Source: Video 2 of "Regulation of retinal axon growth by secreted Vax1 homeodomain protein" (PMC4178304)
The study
Vax1 is a transcription factor made by cells along the optic pathway but not by retinal ganglion cells (RGCs), whose axons are abnormal in mice lacking Vax1. The authors culture pieces of embryonic mouse retina in collagen gel and test how Vax1 affects RGC axons.

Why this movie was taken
It is the treated case; a companion movie uses a FITC-labelled 6X-His peptide as control. An E13.5 mouse retinal explant was cultured for 24 h before recording. Purified Vax1-His protein tagged with FITC (green, 500 ng/ml) is put in the medium; a figure legend says this was done after 180 min of recording, and a label '+Vax1-His-FITC' is printed in later frames. Main view: phase contrast (grey), explant at left edge with RGC axons. Lower-right inset: FITC fluorescence, magnified from the area at the red arrowhead; black at the start. Images every 15 min; printed clock appears to be hours:minutes. Scale bar 100 µm.

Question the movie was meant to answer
What happens to the axons, and where is FITC signal seen, before and after labelled Vax1 is added?

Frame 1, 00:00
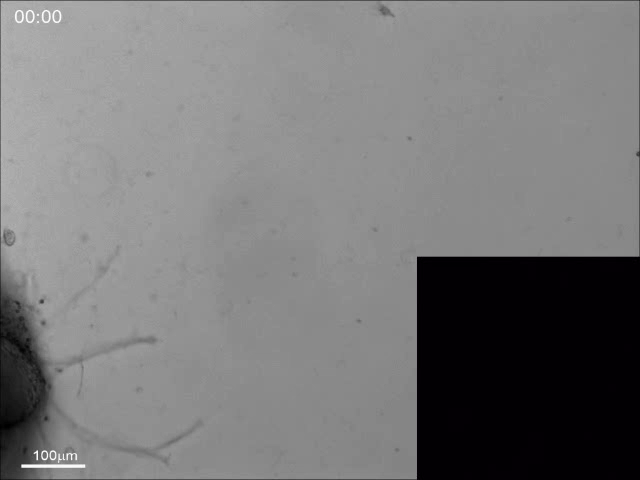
Retinal ganglion cells in this E13.5 explant are sending axons out of the tissue into collagen, about a day after plating. Each axon is driven by a growth cone at its tip, where actin and microtubules push forward, membrane is added and external cues are read; in the embryo this carries axons out through the optic stalk toward the chiasm. Cells along that route make Vax1, but the ganglion cells do not. A transcription factor normally acts inside the cell that makes it, yet some homeodomain proteins, such as Engrailed and Otx2, are known to pass between cells, and Engrailed can act on retinal axons through local translation. The experiment asks whether Vax1 supplied from outside changes axon growth, and whether the protein associates with the axons.

At this point no Vax1 has been added, and the inset shows no FITC signal. The dense retina has extended a few processes, roughly 150 to 250 µm long, that are thick enough to be probably bundles of several axons. The middle one ends in a blunt, slightly swollen tip, likely its growth cones, and the lower one splits into two, as axons within it separate or branch. Much of the collagen ahead is empty, so there is room for growth, but one frame cannot show its rate.

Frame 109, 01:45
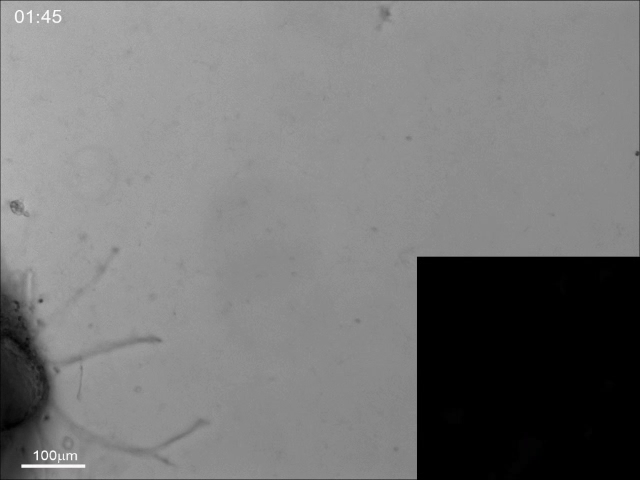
The axons are barely advancing before Vax1 is added, which sets the baseline for the treatment. In 105 min the middle bundle and the two lower branches each lengthen by only about 10 µm, mostly in the last 45 min, while the upper process makes no clear gain. That is about 5 µm per hour, much slower than the tens of micrometres per hour known for retinal axons in favourable conditions. The growth cones are probably alive but stalling, with protrusion and retraction nearly balanced, perhaps because plain collagen offers little growth-promoting signal. The middle tip narrows from blunt to tapered, as if its growth cones were reorganising.

The culture itself is active: a loose cell beside the explant crawls about 45 µm and changes shape, so the gel permits movement. It is probably non-neuronal, but no marker identifies it. The inset stays essentially dark, its faintest patches no more than background.

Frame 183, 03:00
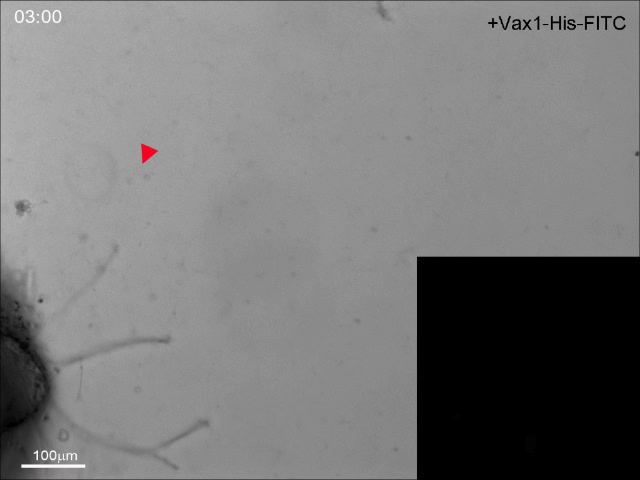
The baseline before Vax1 is slow and uneven rather than a uniform stall. In 75 min the middle bundle gains about 15 µm, roughly twice its earlier rate, and its tapered tip ends slightly flared, as a growth cone spreading at the front would look. The lowest branch gains perhaps 5 to 10 µm, while its sister branch and the upper process barely move. Since neighbouring axons share the same medium, the difference probably lies in each growth cone or its local collagen. Any Vax1 effect must therefore exceed this spontaneous variation.

Vax1-His-FITC is marked as added only now, so none of this growth can be credited to it. The arrowhead points to the collagen ahead of the upper process, so the magnified area probably includes that process and the space it could grow into. The inset holds only traces at the limit of detection, which are probably autofluorescence. That would make it a true unlabelled baseline for the axon. Any later signal must also wait for the protein to diffuse through the gel.

The loose cell now mostly stays put, reshaping and extending a thin process.

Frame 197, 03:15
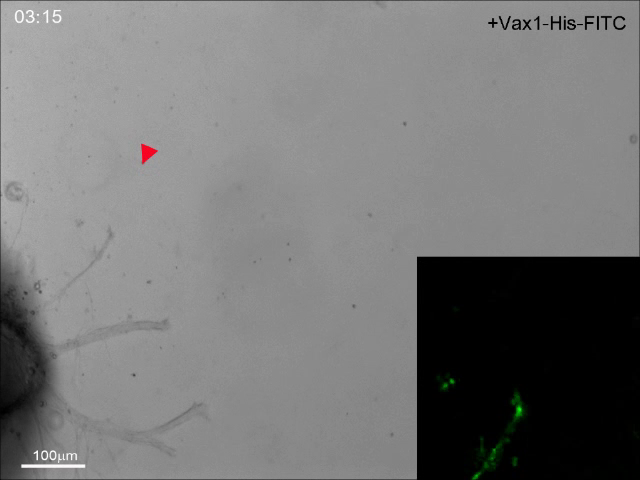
Vax1 protein is accumulating on the retinal axons within 15 min of its addition, before any clear growth response. FITC now outlines the upper process as puncta along its shaft, with one of the brightest spots near the tip, where the growth cones should be, while the surrounding collagen stays dark. The protein is therefore concentrated there rather than simply filling the gel. The pattern in the inset matches this process and its neighbouring particles, so the dark inset before addition did show unlabelled axons.

The puncta could be clusters bound to surface molecules, perhaps sugar chains, or endocytic vesicles; this view cannot separate binding from entry. Some nearby particles are also labelled, so nonspecific sticking is possible and the control peptide matters.

No axon has measurably lengthened once the shift of the whole culture is discounted. A changed focal plane probably explains why the bundles look wider and their fibres and splayed tips clearer.

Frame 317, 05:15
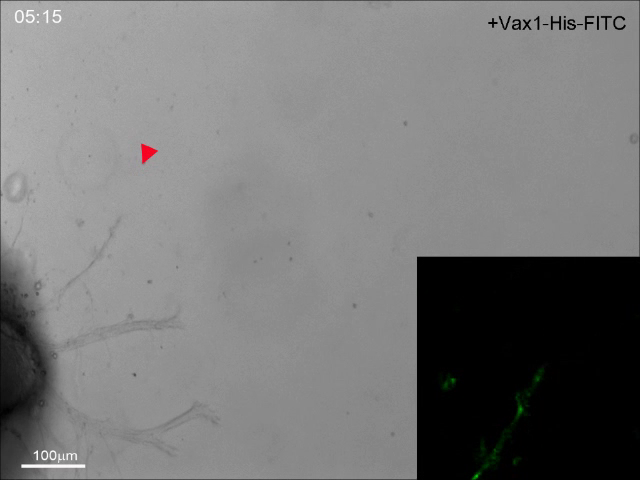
The axons are now growing on several fronts, and the upper process has begun to advance after making no clear gain before Vax1. Over these two hours it, the middle bundle and the upper branch of the lower fork each gain roughly 20 µm, while the lowest branch hardly moves. From about 04:15 some axons at one side of the middle bundle's tip peel away, and by 05:15 they form a short separate prong, so the bundle is starting to split. The bundle's rate of about 10 µm per hour only matches its rate just before addition. The stronger hint of a Vax1 effect is that previously quiet axons join in; spontaneous restarting remains possible without the control.

The upper growth cone stays nearly in place for over an hour, then sends a thin labelled extension forward by 04:45, which is longer by 05:15. A Vax1-marked spot stays behind at the old tip, but it loses about half its FITC between 04:15 and 05:15, when the nearby particle loses much less. Some labelled growth-cone membrane was therefore probably carried forward into the new segment, though fresh capture from the medium could add to it. A smaller dimming shared by shaft and particle at 05:15 is likelier to be focus than loss of protein.

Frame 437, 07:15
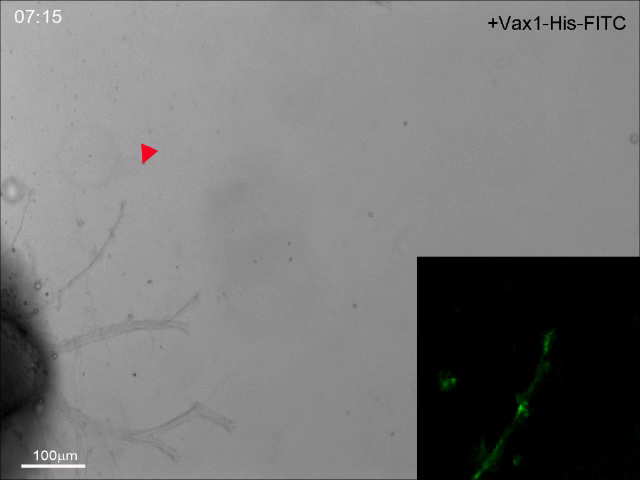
Axon growth is now broader and faster than before Vax1, and it is speeding up in individual growth cones. The prong that left the middle bundle becomes a distinct branch and advances about 40 µm, while the rest of the bundle gains only about 10 µm. This branch runs at roughly 20 µm per hour, above the best rate seen before addition. A fine process, probably a single axon, becomes visible near the tip of the lower fork by about 06:45 and is roughly 40 µm long at 07:15. The upper branch of that fork gains about 25 µm. The lowest branch and a thin process at the explant's upper edge barely move, so any response to Vax1 is not uniform.

The labelled upper axon gains a little over 20 µm, nearly all in the first hour, curving as it goes, then slows. Vax1 covers the new segment up to its tip, while the spot at the old tip stays put, as if tied to fixed shaft membrane or matrix. FITC partly recovers on axon and particle together, so focus explains the shared part of the earlier dimming better than bleaching. Surface and internal protein remain indistinguishable.

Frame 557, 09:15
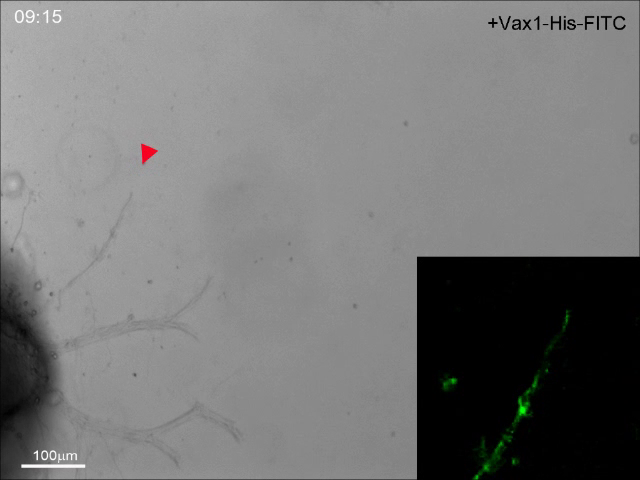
The axons keep growing about four to six hours after Vax1 was added, but the acceleration I described has not continued. The separated middle branch gains about 30 to 35 µm, roughly 15 µm per hour against 20 before. The rest of that bundle gains 15 to 20 µm, the upper branch of the lower fork just over 20, and the fine axon near that fork about 25. The lowest branch, almost idle until now, adds about 10 µm, while the process at the explant's upper edge still barely moves.

The labelled axon grows in steps: its growth cone stays put until 07:45, advances by 08:15, pauses for about half an hour, then advances again, about 16 µm in all. During the pause, at 09:00 only, a Vax1-bearing thread about 30 µm long folds back from the tip, and it is gone by 09:15. It is probably a side process that the growth cone sent out and withdrew, though a drifting strand is possible. The broad labelled tip gives way to a thinner shaft as the cone moves on, consistent with the former growth cone consolidating into axon. Vax1 again reaches the tip. The fixed spot behind brightens about twice as much in proportion as the nearby particle, hinting at continued local accumulation, though focus may contribute.

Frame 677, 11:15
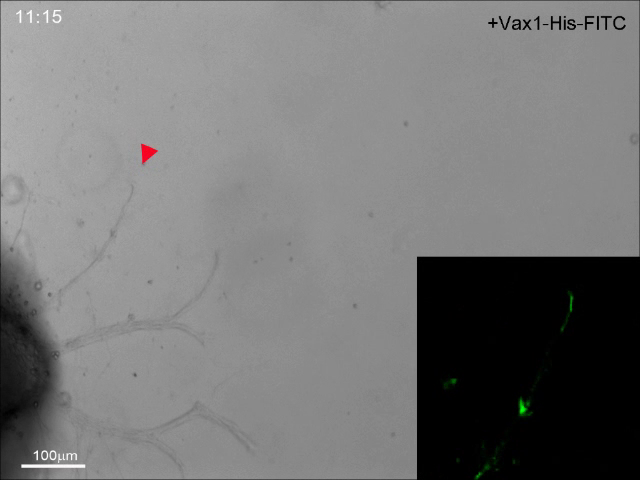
The axons keep growing six to eight hours after Vax1 was added, and the slowing I noted was temporary. The separated middle branch gains about 40 to 45 µm, back to over 20 µm per hour, and curves away from its parent bundle. The fine axon near the lower fork gains about as much, roughly 40 µm. The rest of the middle bundle gains 10 to 15 µm and the upper branch of the lower fork just over 20. The lowest branch, long the least active, now adds about 20 µm and reaches the limit of the view, so growth has become general rather than confined to a few growth cones. The process at the explant's upper edge still pauses.

The labelled axon holds until 09:45, advances about 15 µm by 10:45, then stops. At 11:00 a faint labelled hook lies to one side of its tip, so the growth cone is probably beginning to probe a new direction while it pauses. Vax1 marks the tip and the fixed spot most strongly. The shaft between them is dim at 11:15, but it was well labelled at 11:00 and the nearby particle dims at the same moment, so this is a focus or display change rather than loss of protein. The fixed spot has become about three times as bright as the particle at several time points here, which supports slow accumulation at that site.

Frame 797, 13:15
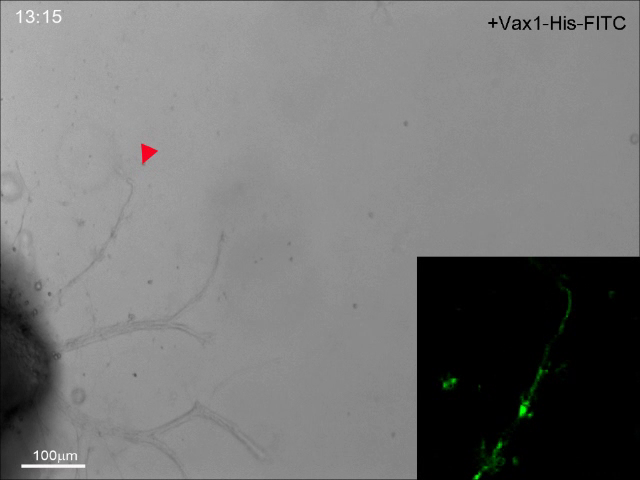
The labelled axon changes course sharply, starting about eight hours after Vax1 was added, so its growth cone is still steering as well as extending. By 11:30 a short labelled segment lies to one side of the old tip, and by 13:15 the axon has bent back toward the explant's side and run about 40 to 45 µm along that new course, most of it by 12:15. Local collagen or a one-sided grip probably turns it; Vax1 in the medium offers no obvious direction.

Vax1 is fainter on this new stretch than on the segment at the bend, which was the former tip and now stays put as shaft. Its foremost part lies beyond the magnified area, so the labelling of the growth cone itself is no longer seen. Farther back a thin Vax1-bearing thread leaves the shaft from about 11:45 and reaches roughly 20 µm, probably a filopodium or young side branch.

Elsewhere the separated middle branch gains about 30 µm and the upper branch of the lower fork just under 20, near earlier rates, and the fine axon near that fork adds about 20. The parent bundle adds about 10 µm and splays at its tip. From about 12:00 the process at the explant's upper edge grows again past the loose cell, by some 40 to 50 µm.

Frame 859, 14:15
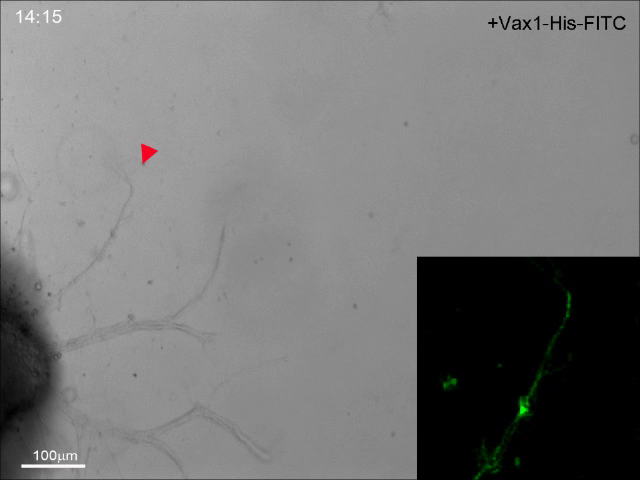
The axons are still extending about eleven hours after Vax1 was added, and the labelled one seems to carry a side branch. The thread leaving its shaft persists through the hour, carries Vax1 along its length, clearest around 14:00, and reaches about 20 µm. That supports a filopodium or young collateral, though a matrix strand holding protein is not excluded. Beyond its bend the main axon gains perhaps 10 µm and looks like two diverging strands, either two axons separating or one branching. Vax1 is faint on the part still inside the magnified area, and the tips lie outside it.

Vax1 brightness at the fixed spot falls, rises and falls again together with the nearby particle, so these swings are probably focus or display. Even so, the spot stays about twice as bright as the particle or slightly more, against roughly one and a half times at 07:15, so slow accumulation there remains plausible.

The separated middle branch and the upper branch of the lower fork each gain about 10 µm, the parent bundle and the fine axon near the fork slightly less. The process at the explant's upper edge gains about 20 µm, confirming that it has restarted. Growth is sustained but uneven; crediting Vax1 still requires the control peptide.

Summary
Retinal ganglion cell axons leave the explant in bundles, advancing by growth cones that extend, pause and turn. Before Vax1 (00:00–03:00), growth is slow: the middle bundle gains about 22 µm, the lower branches 10–15 µm, and the upper process makes no clear gain. By 03:15, within one frame of addition, Vax1-His-FITC marks the upper axon as puncta, with a bright spot near its tip. From about 04:45 this axon advances in steps, and Vax1 soon covers the new segments. From about 04:15 axons peel away from the middle bundle; between 07:15 and 14:15 this branch gains roughly 120 µm, mostly at 15–20 µm per hour. A fine axon appears near the lower fork by about 06:45 and gains some 95 µm from 07:15. The fork's upper branch also keeps lengthening, while the lowest branch and the process at the explant's upper edge join late. From about 11:00 the labelled axon bends sharply, and its newest stretch carries little Vax1. Other work offers a mechanism: Engrailed must enter retinal axons and use local translation to turn them (PMC4366559), and mice whose Vax1 cannot bind heparan sulphate proteoglycans or enter RGC axons show slow axon growth (PMC9981622). Neither step is demonstrated here.

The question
Axons lengthen slowly before Vax1, and more of them grow, some faster, afterward (compare 00:00–03:00 with 03:15–14:15). The upper branch of the lower fork, for example, goes from about 4 to about 10 µm per hour. The inset is essentially dark until addition, although it includes the upper axon; from 03:15 FITC lies on that axon's shaft and tip, later on its new segments (07:15, 11:15) and faintly beyond its bend (14:15), while most surrounding collagen stays dark. In the two companion films with 6X-His-FITC, no axon-shaped signal appears, even at the same 500 ng/ml, and the axon tips stay nearly in place for 14 h. This argues that the peptide tag and dye alone give neither the labelling nor the growth. It does not prove that Vax1 caused the growth: each film shows one explant, the control axons were hardly growing before the peptide was added, and the middle bundle here was already quickening before 03:00. Nor can the movie separate surface binding from entry, and labelled particles show that Vax1 also sticks to things other than axons.

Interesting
First, the Vax1 spot at the old tip stays fixed from 03:15 to 14:15 on a small swelling of the axon. It loses about half its signal as the growth cone leaves (04:15–05:15), then by 10:00 is brighter than at first, about three times as bright as the nearby particle. Labelled membrane may first move on with the cone, and a site rich in sugar chains or endocytic vesicles may then refill. A sticky matrix deposit is also possible. The position is certain, the cause is not, because focus and display vary. Heparinase, an acid wash and confocal sections with a membrane dye would test this.

Second, axons leave the middle bundle from about 04:15, and their branch becomes the fastest grower over the whole period. Vax1 might weaken axon–axon adhesion, but spontaneous separation is equally possible. My confidence in a link is low. Counting separations across many explants, with Vax1 or control peptide, would test it.

Third, Vax1 is several times fainter on the stretch grown after the bend than on the shaft at the bend, so extension may not need heavy local labelling. Alternatively, this stretch lies out of focus or the free protein is running low, and its growing tip lies outside the inset and cannot be judged. I am fairly sure of the faintness of the visible part. Z-stacks, a wider fluorescence view, fresh Vax1 and washout would distinguish these.

